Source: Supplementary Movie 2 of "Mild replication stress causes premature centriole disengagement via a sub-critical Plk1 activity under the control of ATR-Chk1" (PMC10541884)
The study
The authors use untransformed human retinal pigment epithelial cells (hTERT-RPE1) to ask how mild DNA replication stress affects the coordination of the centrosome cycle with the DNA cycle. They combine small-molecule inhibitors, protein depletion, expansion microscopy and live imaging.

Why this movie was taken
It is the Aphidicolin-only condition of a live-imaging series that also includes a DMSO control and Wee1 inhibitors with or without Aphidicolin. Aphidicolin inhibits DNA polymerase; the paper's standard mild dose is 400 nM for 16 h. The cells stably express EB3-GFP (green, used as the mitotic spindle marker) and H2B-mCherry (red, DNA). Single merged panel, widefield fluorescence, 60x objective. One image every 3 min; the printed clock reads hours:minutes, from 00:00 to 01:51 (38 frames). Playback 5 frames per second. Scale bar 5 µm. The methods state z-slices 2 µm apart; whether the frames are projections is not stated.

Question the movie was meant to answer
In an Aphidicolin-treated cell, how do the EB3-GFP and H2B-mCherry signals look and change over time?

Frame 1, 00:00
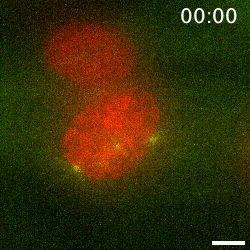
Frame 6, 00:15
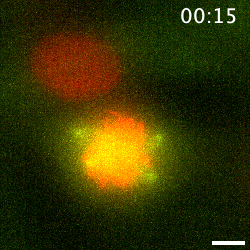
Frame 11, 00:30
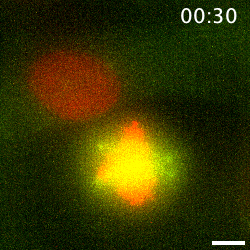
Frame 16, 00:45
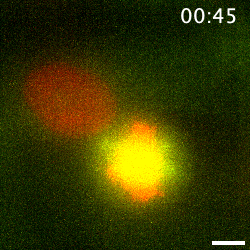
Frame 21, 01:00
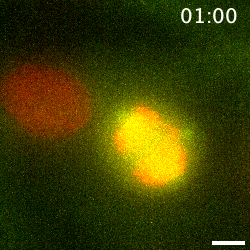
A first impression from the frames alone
Three, then four EB3 organizing centres, arranged 3+1 and dispersing before envelope breakdown. Seen: three foci at 00:00; four at 00:03, three grouped about 3 µm apart on one side of the nucleus and one opposite. By 00:06 all are at least 6 µm apart around a still intact nucleus. Established: a normal G2 cell should show two centres, because engaged daughter centrioles do not act as separate centres. Inference: premature centriole disengagement could give four one-centriole centres, but simple disengagement in two separated centrosomes predicts 2+2, not 3+1. The 3+1 pattern could mean that one centriole had already crossed the nucleus, that more than four centrioles exist, or that a centre lay out of focus at 00:00. Centres moving several µm in 3 min suggests they were no longer linked.

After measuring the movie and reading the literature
Four spindle-organizing centres spread before nuclear envelope breakdown
In the one drug-treated human cell shown, four separate microtubule centres, instead of the usual two, spread around the nucleus before its envelope breaks down and then settle into two pairs, which is the defect the paper set out to illustrate.

What could not be tested comes first. No centriole is labelled, there is no z information, and there is only one Aphidicolin-only cell. Centriole number per focus and sibling identity are therefore unknown.

What is seen is solid. A normal cell entering mitosis has two microtubule centres. Here there are exactly four strong EB3 foci at 00:03 and 00:06, whereas the same test finds at most two in 20 of 20 early frames from four cells in the other movies. At 00:03 three lie in a row 3.3-3.4 µm apart and the fourth at least 8.4 µm off; at 00:06 all are at least 6.0 µm apart, and at 00:09 at least 4.8. EB3 in the nucleus relative to around it stays at 1.02-1.06 to 00:06, then climbs to 1.34 and 1.85, as it does at breakdown in DMSO. So the foci separate before breakdown.

Two parts of the first reading weaken. 'Three, then four' is unresolved: a faint fourth spot exists at 00:00, but DMSO shows a stray spot as strong in 3 of 5 frames. And 3+1 is securely seen in only one frame; from 00:06 to 00:15 the foci cluster 2+2 in 4 of 4 frames. It therefore needs no special cause, though one is not excluded.

Movement was tested. From 00:03 to 00:06 no pairing fits rigid motion in the image plane better than 3.0 µm. The least-movement pairing moves the left two foci one way around the nucleus and the right two the other, as prophase separation of two split pairs would. The next pairing, only slightly longer, does not. That route is plausible, not shown.

The cause is inferred: disengagement of both centriole pairs. The source reports both pairs disengaged in 15.6% of treated G2 cells, and earlier work found single centrioles in the extra poles of over 90% of treated multipolar RPE1 cells. Against it, most disengaged G2 pairs in Fig. 1F stay within one centriole length. Doubled centrosomes are less likely on nuclear size, a weak one-cell test. Centriole-free fragments are not excluded by EB3.

Fig. 3A prints this cell with its four foci around an intact nucleus, and Fig. 3B counts such entries. Moving and unequally shared centrioles in prophase are known after Cep57 loss. The finding is real, expected, and essentially the phenotype the movie illustrates; only the path of the foci in one cell is undescribed in what I read. Fig. S2A was unavailable.

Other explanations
1. Four whole centrosomes after failed division or overduplication, about 9%. For: cell history unseen; EB3 cannot tell one centriole from two. Against: prophase nuclear area 170 µm² in frame 3 against 165-170 in DMSO (one cell each, threshold-dependent, so weak), and over 90% single centrioles in earlier work.
2. Centriole-free PCM fragments, about 5%. For: the paper reports loss of PCM integrity; flux spread at 00:09 is nearly two-fold. Against: similar fluxes at 00:06, persistence over frames 2-6, same centriole data.
3. Noise, saturation, repeated frame or a neighbour's centrosomes, under 1%: 20 of 20 comparison frames have at most two strong foci; positions differ in every frame.
4. A special cause for 3+1 (one centriole crossing the nucleus, or more than four centrioles): not required, not excluded. Unequal sharing of disengaged centrioles is known after Cep57 loss.
5. Rigid rotation of nucleus plus foci: the best of all 24 pairings from 00:03 to 00:06 still leaves 3.0 µm rms, so rigid motion in the image plane does not explain it. Tilt in z is untested.

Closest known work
PMC10541884 (source, opened): nearest of all; same cell, same foci, same explanation. Left over: distances, geometry and movement.
PMC6687892 (opened): 400 nM Aphidicolin, RPE1 EB3-GFP, transient multipolar spindles, single centrioles in extra poles; described as visible shortly after breakdown, while this one cell shows four centres before it.
PMC6389942 (opened): Cep57-depleted HeLa with live centrin; disengagement already in prophase, moving centrioles, sometimes unequal distribution, daughters with microtubule-organizing activity. Different cause and cell type; same kind of behaviour.
Not opened, abstracts only: PMC7262599 and PMC10791920 (prophase centrosome separation and positioning), PMC5474744 (disengagement after mitotic delay in RPE1).
What is left as new is only the path of the four centres in one cell.

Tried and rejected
Weak fourth focus at 00:00: first judged probable, now unresolved, because DMSO has an equally strong stray spot in 3 of 5 frames. Opposed rotation of two pairs: holds for the best pairing only. From 00:00 to 00:03 two pairings are about equal (9.4 and 10.5 µm), so no track across it is trusted. H2B intensity as ploidy test: display scaling differs and red saturates from 00:12. Nuclear masks in frames 1-2 merged with the neighbour; areas discarded, centres set by eye. Nuclear rotation by texture: correlation 0.42-0.50, about 15 degrees, unreliable after 00:09. Focus width 0.9-1.5 µm cannot separate one from two centrioles. A step of 1.7-5.2 µm in 3 min is a least-displacement figure and does not by itself show that foci are unlinked.

